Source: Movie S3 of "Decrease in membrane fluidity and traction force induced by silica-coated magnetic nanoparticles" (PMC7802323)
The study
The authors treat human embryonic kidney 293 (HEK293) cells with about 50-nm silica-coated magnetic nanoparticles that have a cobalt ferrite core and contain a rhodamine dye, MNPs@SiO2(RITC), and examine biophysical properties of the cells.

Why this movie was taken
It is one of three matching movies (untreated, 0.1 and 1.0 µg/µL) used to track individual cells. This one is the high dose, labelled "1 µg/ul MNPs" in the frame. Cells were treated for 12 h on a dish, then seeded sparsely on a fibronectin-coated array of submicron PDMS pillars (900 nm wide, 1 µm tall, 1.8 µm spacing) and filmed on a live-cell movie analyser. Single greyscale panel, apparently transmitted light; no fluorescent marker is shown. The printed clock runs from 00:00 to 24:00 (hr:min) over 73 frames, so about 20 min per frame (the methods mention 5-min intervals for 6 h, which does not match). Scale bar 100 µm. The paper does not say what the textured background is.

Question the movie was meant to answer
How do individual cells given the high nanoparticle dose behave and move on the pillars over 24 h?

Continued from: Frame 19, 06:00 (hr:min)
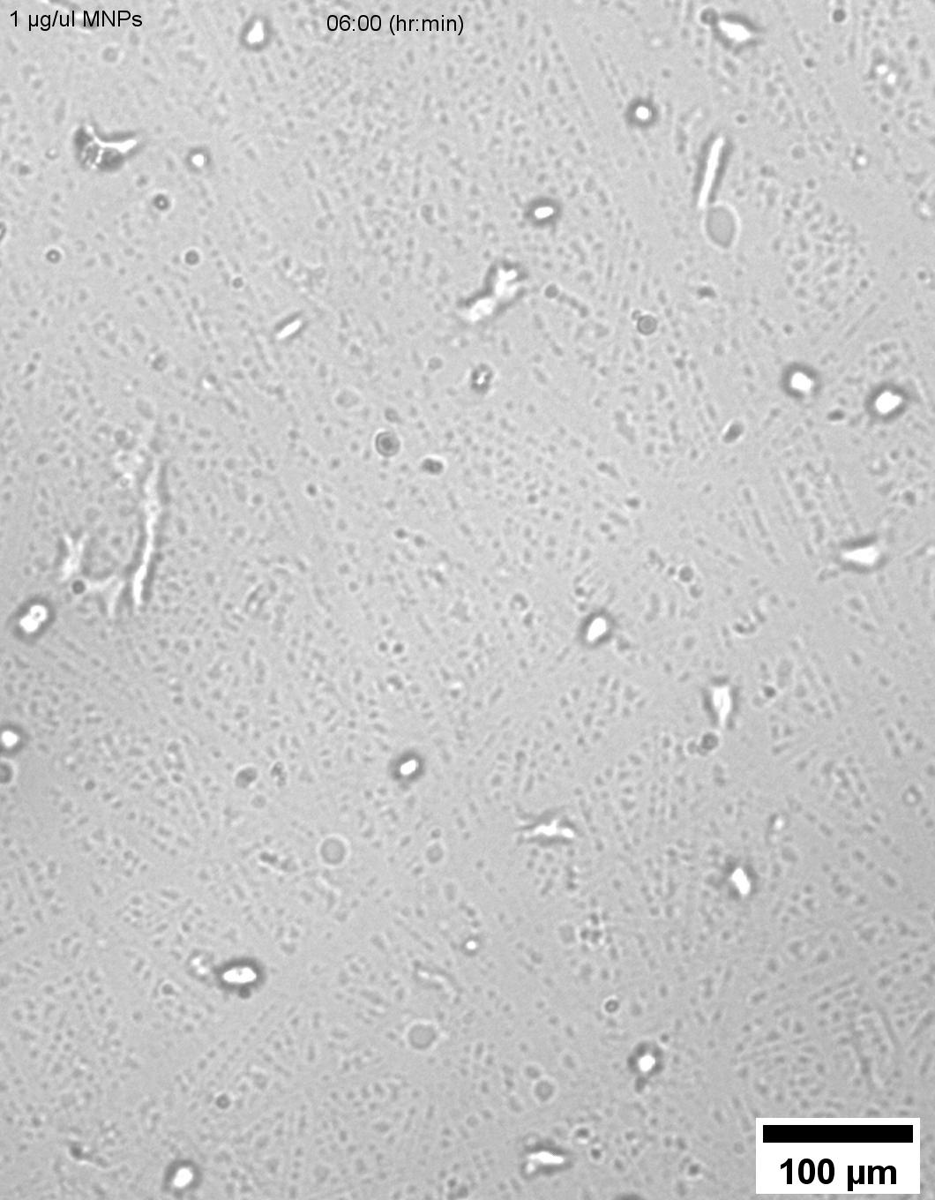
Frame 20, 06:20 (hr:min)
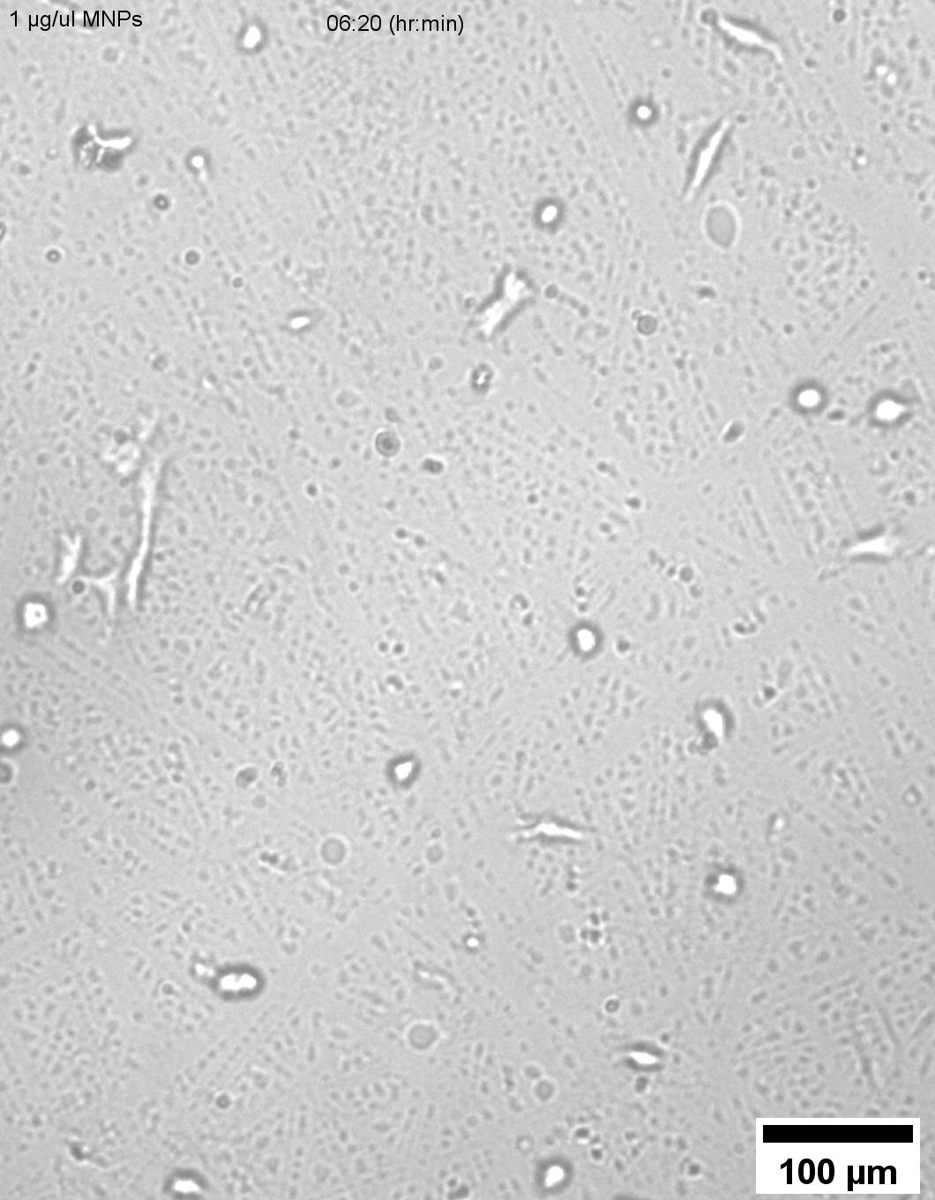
Cells keep switching between extension and rounding, with no common direction. At the upper right, two cells lengthened: the top one from roughly 30 to 55 µm, while the long cell re-extended its upper end by about 13 µm, reversing its earlier retraction. The upper-centre clump broadened again at both ends, so its compact state was also temporary. Probably new actin protrusions formed adhesions on pillars farther out.

Meanwhile, the bottom-centre cell lost its irregular edge and rounded as it moved about 13 µm, and one of the right-hand pair and the cell near the centre also rounded while shifting about 11 µm. Actomyosin pulling against releasing adhesions fits better than mitosis so far, since none has divided.

The cell I described with a broad front and tapered tail, if it is the one right of centre, withdrew its broad end toward its tail, so that end was not a stable leading edge.

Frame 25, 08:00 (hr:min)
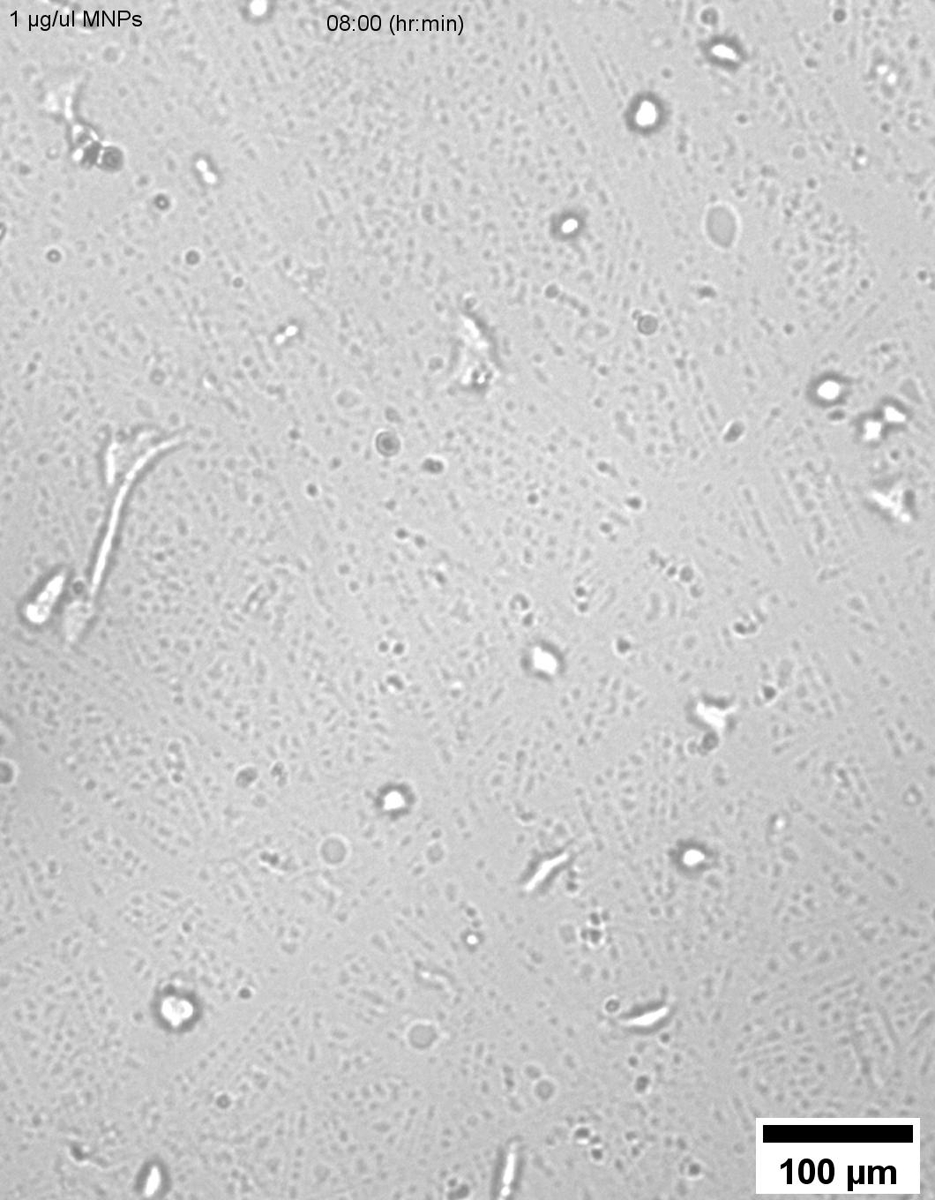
The cells still cycle between rounding, division and respreading, while neighbours increasingly gather together. One member of the right-hand pair became fully round by 07:20, split into two bodies by 07:40, and both were angular by 08:00. This fits cytokinesis followed by rapid re-adhesion of the daughters. Its round neighbour did not split, and the near-centre cell regained points and travelled about 30 µm, so rounding alone does not mark mitosis.

At the upper right, the long cell shortened and moved onto its round neighbour by 07:00; the two then compacted into one refractile body by 08:00. Close cadherin-based adhesion is probable, but stacking, engulfment or fusion is not excluded.

The upper-centre clump flattened into a thin sheet and shifted about 40 µm downward, so its spreading is now stronger. On the left, the rod lengthened to about 115 µm and again abuts both neighbours, showing that the loosening I described was temporary.

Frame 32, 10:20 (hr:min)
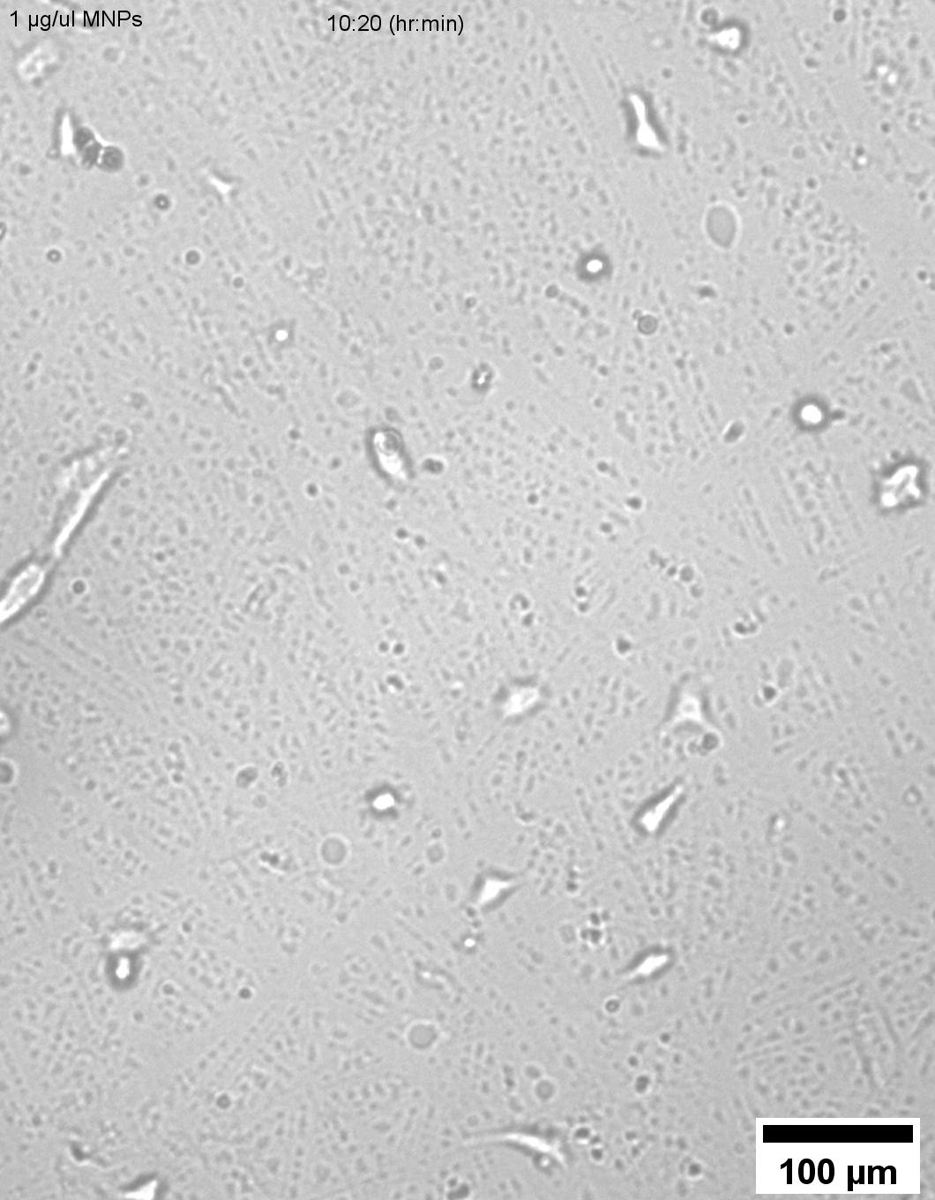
Persistent migration is now clear alongside continued reshaping and another probable division. The upper-centre clump crawled as one unit about 85–90 µm toward the lower left, roughly 38 µm/h. On the way it passed over one small dark body and it now overlaps a ringed one; both have lain in place since the first frame, so the cells crawl across debris rather than shedding it.

On the right, the two new daughters joined the spread cell below them by about 09:20 and compacted into one lobed, refractile cluster, as expected if cell–cell adhesion and cortical tension outweigh substrate grip. Their round neighbour is still round and undivided, so prolonged mitosis or weak adhesion is possible.

Contacts also loosen: the upper-left cells separated, and the compact lower-left body opened into a flattened cell and a round one. That round cell became two bodies at 09:20, which fits cytokinesis, but they shared one outline again by 09:40. The compact upper-right body lengthened and was two-lobed by 10:00, which weakens engulfment of one cell by the other. The left chain shifted outward together.

Several single cells moved 30–40 µm in different directions, repeatedly switching between rounded, pointed and spindle forms, suggesting protrusion without stable polarity.

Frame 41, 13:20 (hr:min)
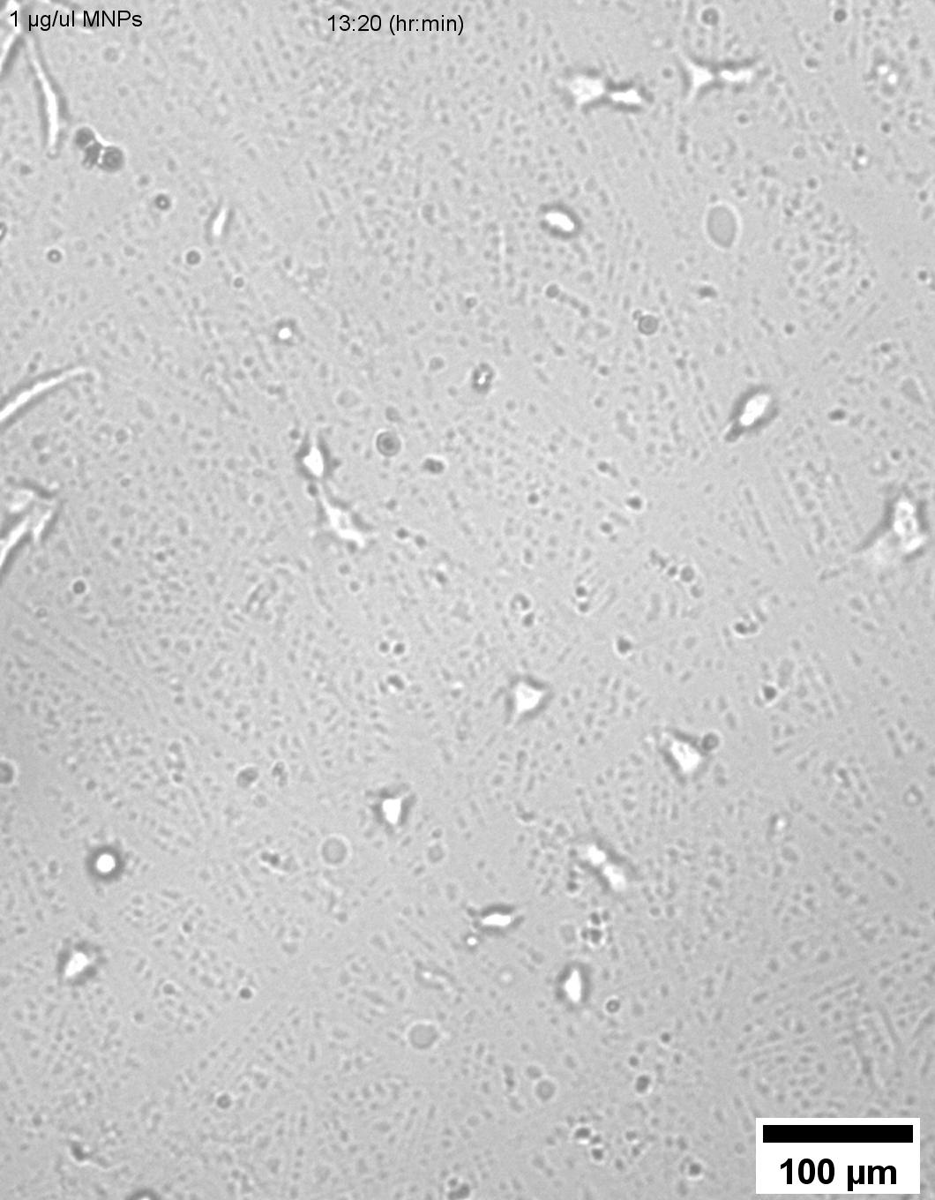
Division and renewed contact loosening dominate this interval, so particle-loaded cells keep cycling well into the recording. Two cells rounded, became paired bodies by 12:00 and then regained irregular edges: the top-right cell, now two pointed cells joined by a bridge, and a former spindle right of centre. This fits mitosis, then cytokinesis and integrin-based re-adhesion. The round, undivided cell on the right also showed two bodies at 10:40, which favours mitosis over weak adhesion, although its products soon shared one elongated outline.

The compact upper-right body, which formed when two neighbours met, has drawn out into two cells joined at a narrow contact, so those cells most likely adhered rather than fused or engulfed one another. The travelling clump crawled off the ringed body it overlapped and opened into two cells linked by a thin tether, supporting a two-daughter origin. The left chain broke apart and the lower-left pair separated by about 70 µm, so cadherin contacts, if present, yield to traction. One of that pair is now round, possibly pre-mitotic.

The right-hand cluster reversed its compaction, pushing out a thin sheet, probably driven by actin. Another lower-centre cell rounded and re-extended without dividing.

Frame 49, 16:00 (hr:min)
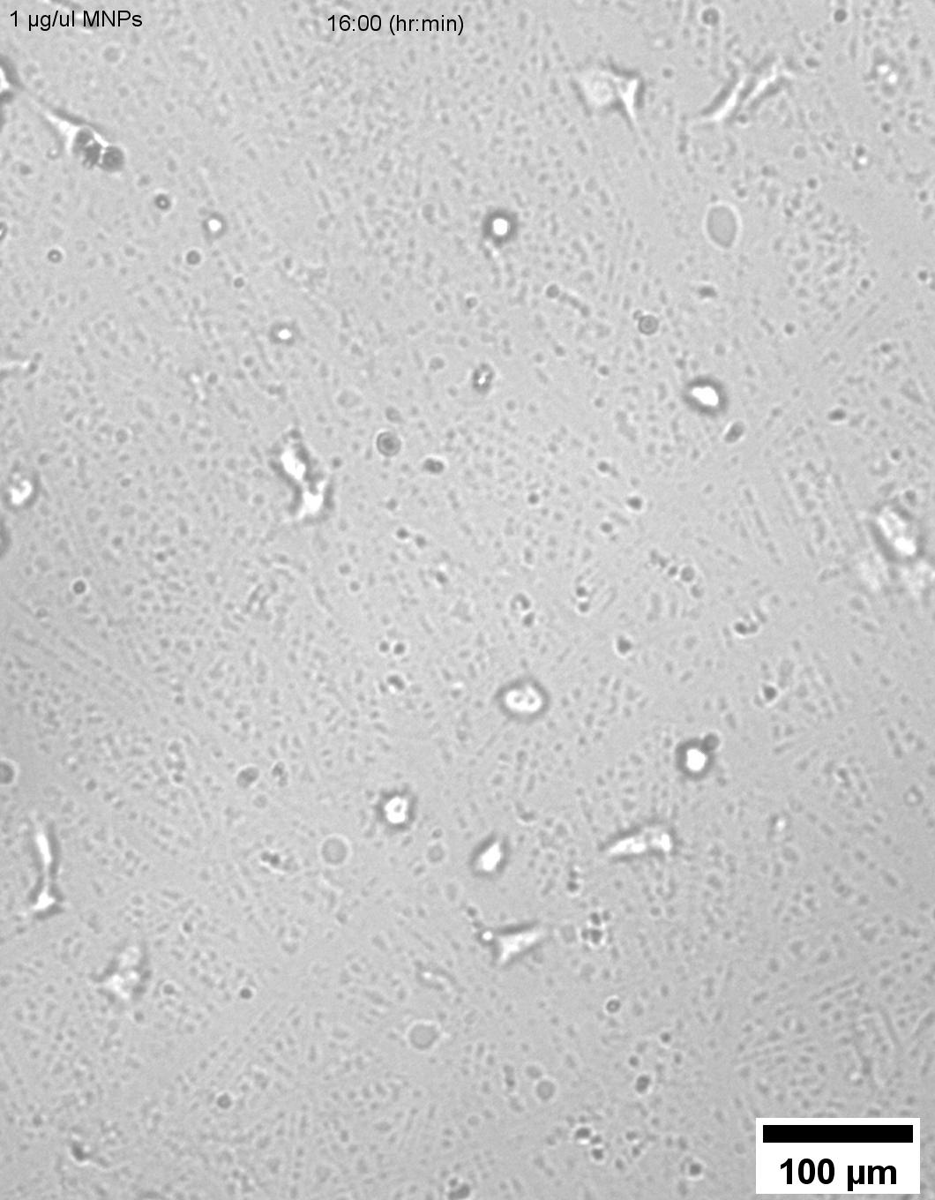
Division continues, and at least one of the rounded cells was probably in mitosis. The round lower-left cell had lengthened with a waist by 14:20 and is now two spread bodies joined by a narrow bridge, which supports the pre-mitotic reading. The near-centre cell rounded by 13:40 and formed two bodies by 14:40, but by 15:40 these shared one smooth outline with two bright spots inside. Either the daughters compacted tightly, or cytokinesis regressed to leave a binucleate cell; no membrane or nuclear marker decides.

A lower-centre cell instead stayed round from 13:40 to 15:00, then regained points without dividing and shifted about 45 µm, so it probably just loosened its grip. Two more cells, one beside a dark body and one in the upper field, have newly rounded, with fates still open.

The tethered daughters drew back into contact, so separation remains reversible. Another right-hand cell crawled about 35 µm away from a dark body that was there before it, while the left chain's members have mostly left view.

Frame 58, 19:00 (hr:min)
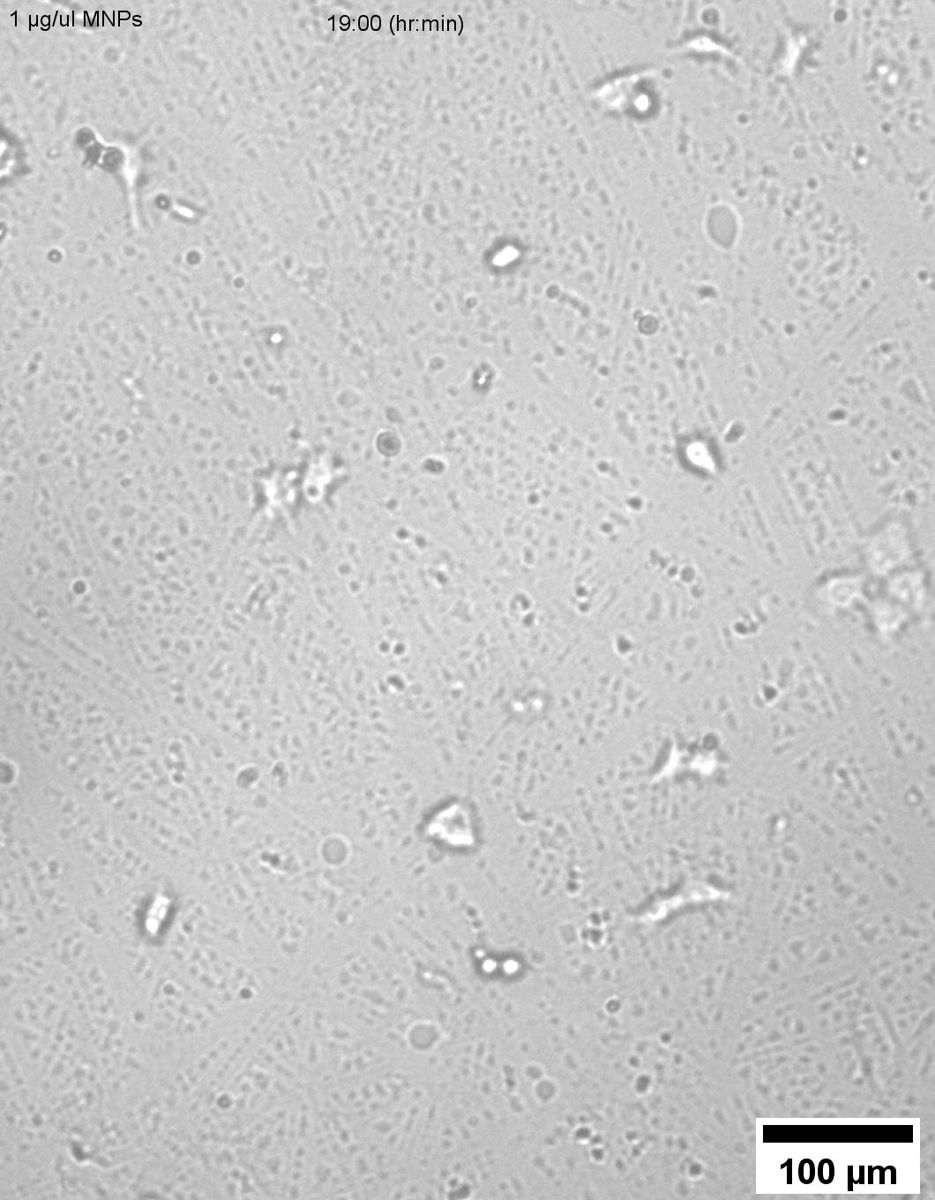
Division peaks while fates diverge, with one probable death. Both cells I left open divided: the one beside the dark body formed two bodies at 16:20, and the upper-field cell did at 16:40. Each pair then shared one outline within 20 min; the first has since become two pointed bodies with a narrow contact, so a closed outline need not mean failed cytokinesis. A rounded cell in the upper-right group formed two bodies at 18:20, and its neighbour is now round. The bottom-centre cell stayed round for about an hour, then formed two bodies by 19:00.

The near-centre cell with two bright spots faded to a pale, low-contrast ring by 16:40. Since 17:00 only two small, motionless spots remain, suggesting that its membrane failed and it lost cytoplasm. Extreme thinning is possible but less likely, since no edge reappears. Its earlier single outline may have been an abortive division, though one death cannot be blamed on the particles.

Two separate lower-centre cells met by 17:40, lined up as a chain, then compacted into one triangular body, probably through cell–cell adhesion and cortical tension. Fusion is not excluded. The right-hand cluster flattened into about four thin, joined cells, and the once-tethered daughters pivoted while staying together.

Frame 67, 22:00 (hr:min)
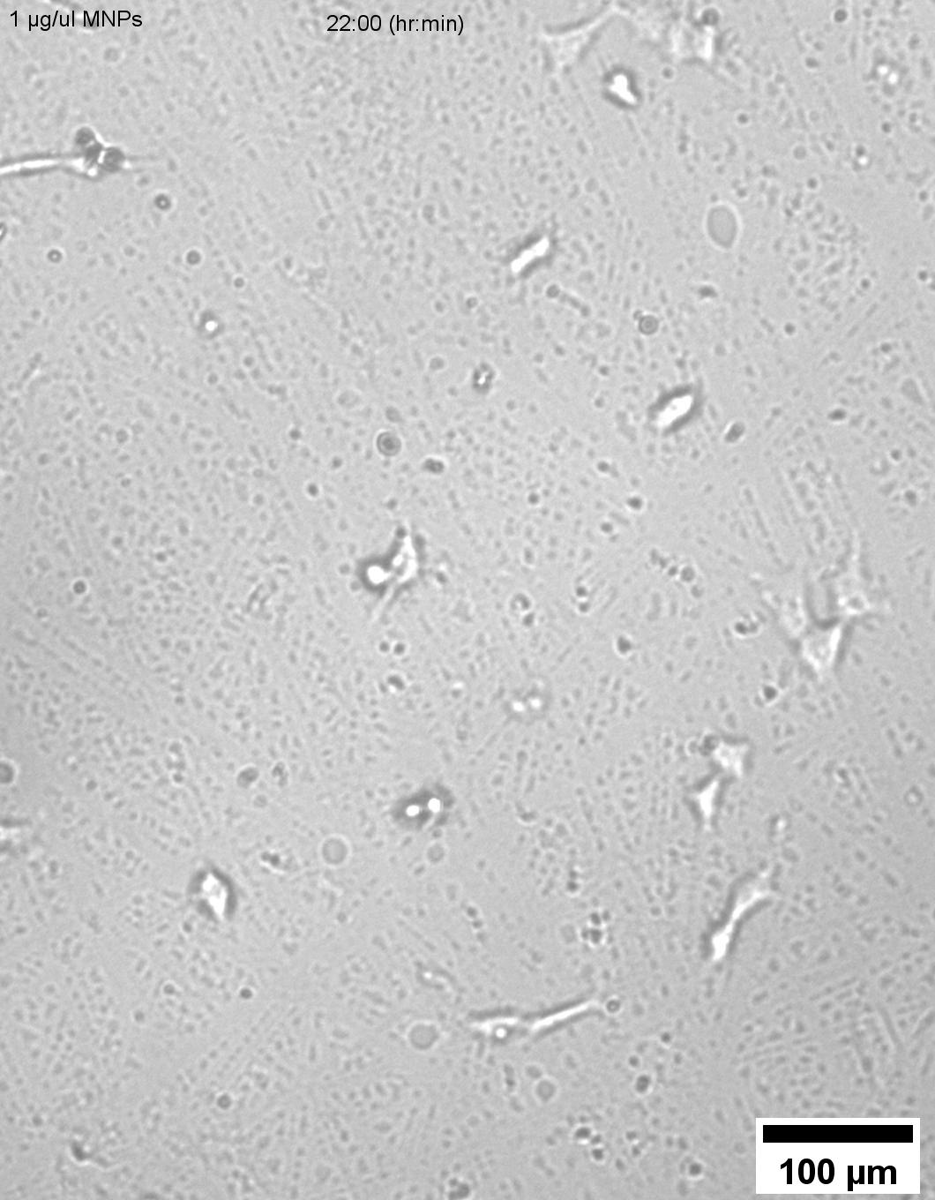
Linked cells now dominate: pairs and clusters stretch, pivot and compact, and one more probable division completes. The round cell in the upper-right group formed two bodies by 19:40, then the group spread into thin, joined cells. The pair beside the dark body stretched into two pointed cells joined by a narrow bridge by 20:20, which supports completed cytokinesis there. The bottom-centre bodies regained irregular edges by 19:20 and are now a thin chain about 90 µm long, again fitting renewed integrin grip after division. The once-tethered daughters travelled together about 80 µm toward the lower right, and one is now rounded while its partner stays spread.

The triangular body opened into separate lobes by 19:20, lengthened, then compacted again into two bright bodies. That weakens the fusion I left open; probably cell–cell adhesion holds the cells while actomyosin tension and substrate grip take turns dominating. In the right-hand cluster, one cell contracted by 21:20 and then respread.

The right-of-centre cell rounded, moved about 35 µm and became a spindle without dividing, so traction persists. In contrast, the two spots left by the swollen cell remain motionless, which strengthens the reading of death.

